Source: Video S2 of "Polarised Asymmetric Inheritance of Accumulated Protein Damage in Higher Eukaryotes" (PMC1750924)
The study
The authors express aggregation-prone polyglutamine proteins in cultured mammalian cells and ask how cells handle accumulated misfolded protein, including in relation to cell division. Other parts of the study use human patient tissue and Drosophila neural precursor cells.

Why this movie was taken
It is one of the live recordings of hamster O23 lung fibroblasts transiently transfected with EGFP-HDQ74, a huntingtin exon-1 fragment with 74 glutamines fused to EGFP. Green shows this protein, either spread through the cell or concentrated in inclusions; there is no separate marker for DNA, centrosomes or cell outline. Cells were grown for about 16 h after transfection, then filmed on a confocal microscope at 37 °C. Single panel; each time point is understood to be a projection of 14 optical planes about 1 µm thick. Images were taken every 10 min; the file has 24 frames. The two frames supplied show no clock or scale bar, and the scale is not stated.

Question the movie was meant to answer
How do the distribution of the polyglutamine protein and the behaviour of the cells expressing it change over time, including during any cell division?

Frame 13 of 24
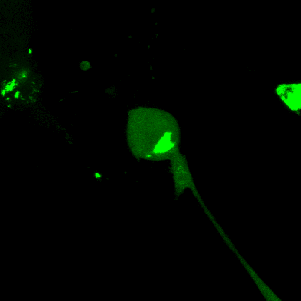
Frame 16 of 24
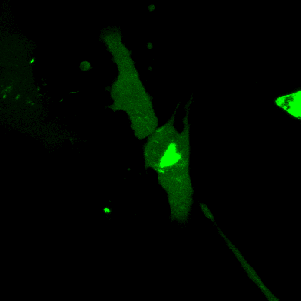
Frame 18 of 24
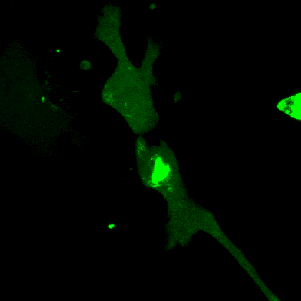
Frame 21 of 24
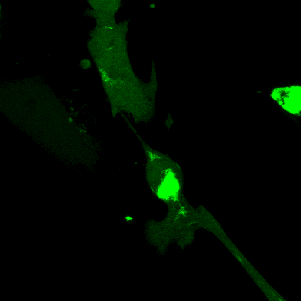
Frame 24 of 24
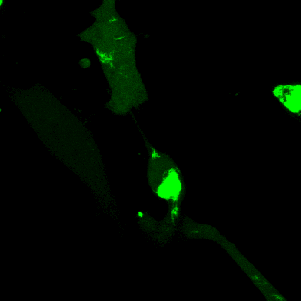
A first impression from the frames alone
A bright 'debris' punctum starts to travel when the fibroblast rounds, possibly carried by an unseen cell. Seen: in frames 1-12 the punctum keeps nearly the same separation from the dim disc, so both look like stationary debris. From frame 13 the disc stays put while the punctum moves. It first moves roughly parallel to the tail (clearest in frames 14-17), then turns toward the inclusion-bearing daughter and ends near her lobe. Its outline also changes from round to wedge-like around frames 9-12. My notes treated all debris as stationary, and this corrects them. Established knowledge: only transfected cells fluoresce here, so untransfected cells are invisible, and cells can take up extracellular polyglutamine aggregates. Inference: the directed, turning path over more than 100 min fits an aggregate on or inside a non-expressing cell that crawls into space freed by the rounding cell. A retraction fibre from the fibroblast, or medium flow, could also move it. Flow is less likely because other small debris stays put.

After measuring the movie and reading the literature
Stray protein clump travels beside a dividing fibroblast
In one movie, one bright clump of huntingtin-fragment protein outside any visible cell stays nearly still for two hours, then glides along a curved path while its neighbour divides; it may be riding a cell the movie cannot show, but neither the carrier nor a link to division is demonstrated.

First, what cannot be tested. This movie has only the green channel, and everything below grey level 10 is black. A cell that does not make the protein would be invisible, so the proposed carrier is inference. There is one clump, one division, and no clear repeat in four other movies.

What is seen. A bright clump of EGFP-HDQ74 lies in the dark beside a fibroblast that divides. Measured against a nearby, nearly motionless disc, it nets 3.4 px over frames 1-12 and 61.7 px over frames 12-24, nearly straight at first and then toward the inclusion-bearing daughter. All 12 later steps exceed 3 px, against 2 of 11 earlier ones. Brightness and size are continuous, so it is one object.

Several details go against the first reader. One early jump of 6.9 px precedes rounding. The fastest travel comes at furrowing and re-spreading, not rounding. Some faint specks nearby also move. The change of outline rests on about 20 pixels.

What moves it? I favour an unseen, non-expressing fibroblast, at about 50%. The paper's Figure S2B shows that such cells surround dividing cells in these cultures: tubulin and DNA stains reveal them in areas black for the green protein. In this movie a barely visible cell carries specks at 11-16 px per frame, similar to the clump's peak speed. The clump also moves away from the visible fibroblast while it divides, from 39 to 56 px. Whether it is inside a cell or stuck on one is unknown.

The main rival, at about 33%, is a fibre or thin sheet of the dividing cell. The clump's vertical position follows the daughter's lobe in frames 13-24 (r = 0.97), and it ends about 5 px from the lobe. A row of specks lies between the two before division. In Video S1 a speck is drawn to a cell along a visible thread. Against a simple pull, the clump moves away first and matches the lobe's later steps at least as well as its current ones, but the points are few. The last approach could well be contact or tether. Flow and drift are unlikely because the disc stays.

In Video S6 one left-behind speck stays within about 1 px for ten frames, so shed material need not move.

The passages found in the source paper do not mention this, and the figures opened do not show this field. Uptake of polyglutamine aggregates by mammalian cell lines and particle transport by fibroblasts are already published. What is left is one descriptive track. Transmitted light would settle it.

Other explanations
1) Mechanical link to the dividing cell (unseen retraction fibre, tail or thin lamella), about 33%. For: disc-corrected vertical position follows the lobe's lower edge in frames 13-24 (levels r = 0.97, steps r = 0.77); specks lie in a row between punctum and fibroblast in frames 10-12; it approaches from 52 px (frame 18) to about 5 px (frames 22-24) and touches; S1 shows such a speck drawn in along a thread. Against: it moves away in frames 13-16; steps match the lobe's later steps at least as well (lag -1 r = 0.69, lag -2 r = 0.68, lag 0 r = 0.59, lag +1 r = 0.39), so it does not trail the lobe. Only 2 of 22 circular shifts reach the zero-lag value, and those are the -1 and -2 shifts; coupling in frames 1-12 is absent (steps r = -0.35). Few autocorrelated points. The late approach alone may well be contact or tether.
2) Carried by the dim left cell, about 7%: its visible edge is 54-96 px away in frames 13-21; it would need a long unseen lamella.
3) Loose particle in medium flow, about 6%: the disc moves no more than about 1 px per frame, and the path is slow and curved.
4) Stage drift, focus or swapped objects, about 4%: disc-referenced, continuous track, steady brightness.

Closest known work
Nearest: PMC5712341 (opened, passages), review: HEK, HeLa, Cos-7, CHO and N2A lines take up extracellular polyglutamine fibrils (citing Ren 2009, Yang 2002). Same: extracellular polyglutamine aggregates and cultured mammalian cells. Differs: no time-lapse of one shed aggregate moving beside a mitotic cell. Ren 2009 was not found in my search and not read.
PMC10937934 (opened, passages): 3T3 fibroblasts sense, take up and transport microdiamonds. Differs: inert particles.
PMC5023734 (opened, passages): HD fibroblasts transmit mutant huntingtin to co-cultured neural cells. Differs: exosomes, endpoint staining.
PMC7297539 (opened, passages): phagocytic glia relay huntingtin aggregates in flies. Differs: in vivo, glia.
PMC7614879 (abstract only): retraction fibres in division. PMC5712531 (abstract only): fibroblasts can engulf dead cells.
Left as new: only one descriptive track of a shed aggregate moving during a neighbour's division; uptake and carriage are not shown.

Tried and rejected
Drift: rejected with the disc as reference. Faint halo of a carrier: impossible, values under 10 are clipped. Dim left cell as carrier: too far away. Dim cell tip as speed control: threshold-dependent, withdrawn in favour of specks carried in that cell. Aggresome position: weaker correlation than the lobe. Automatic links of faint specks swap identities, so only broad statements are kept. Automatic tracking in other movies mixes in spots inside cells, so S1 was checked by eye and S6 by fixed windows; the second S6 speck is contaminated by the returning cell from frame 23. The first cell distance at frame 24 (24 px) missed the dim lobe; the low-threshold value is about 5 px.

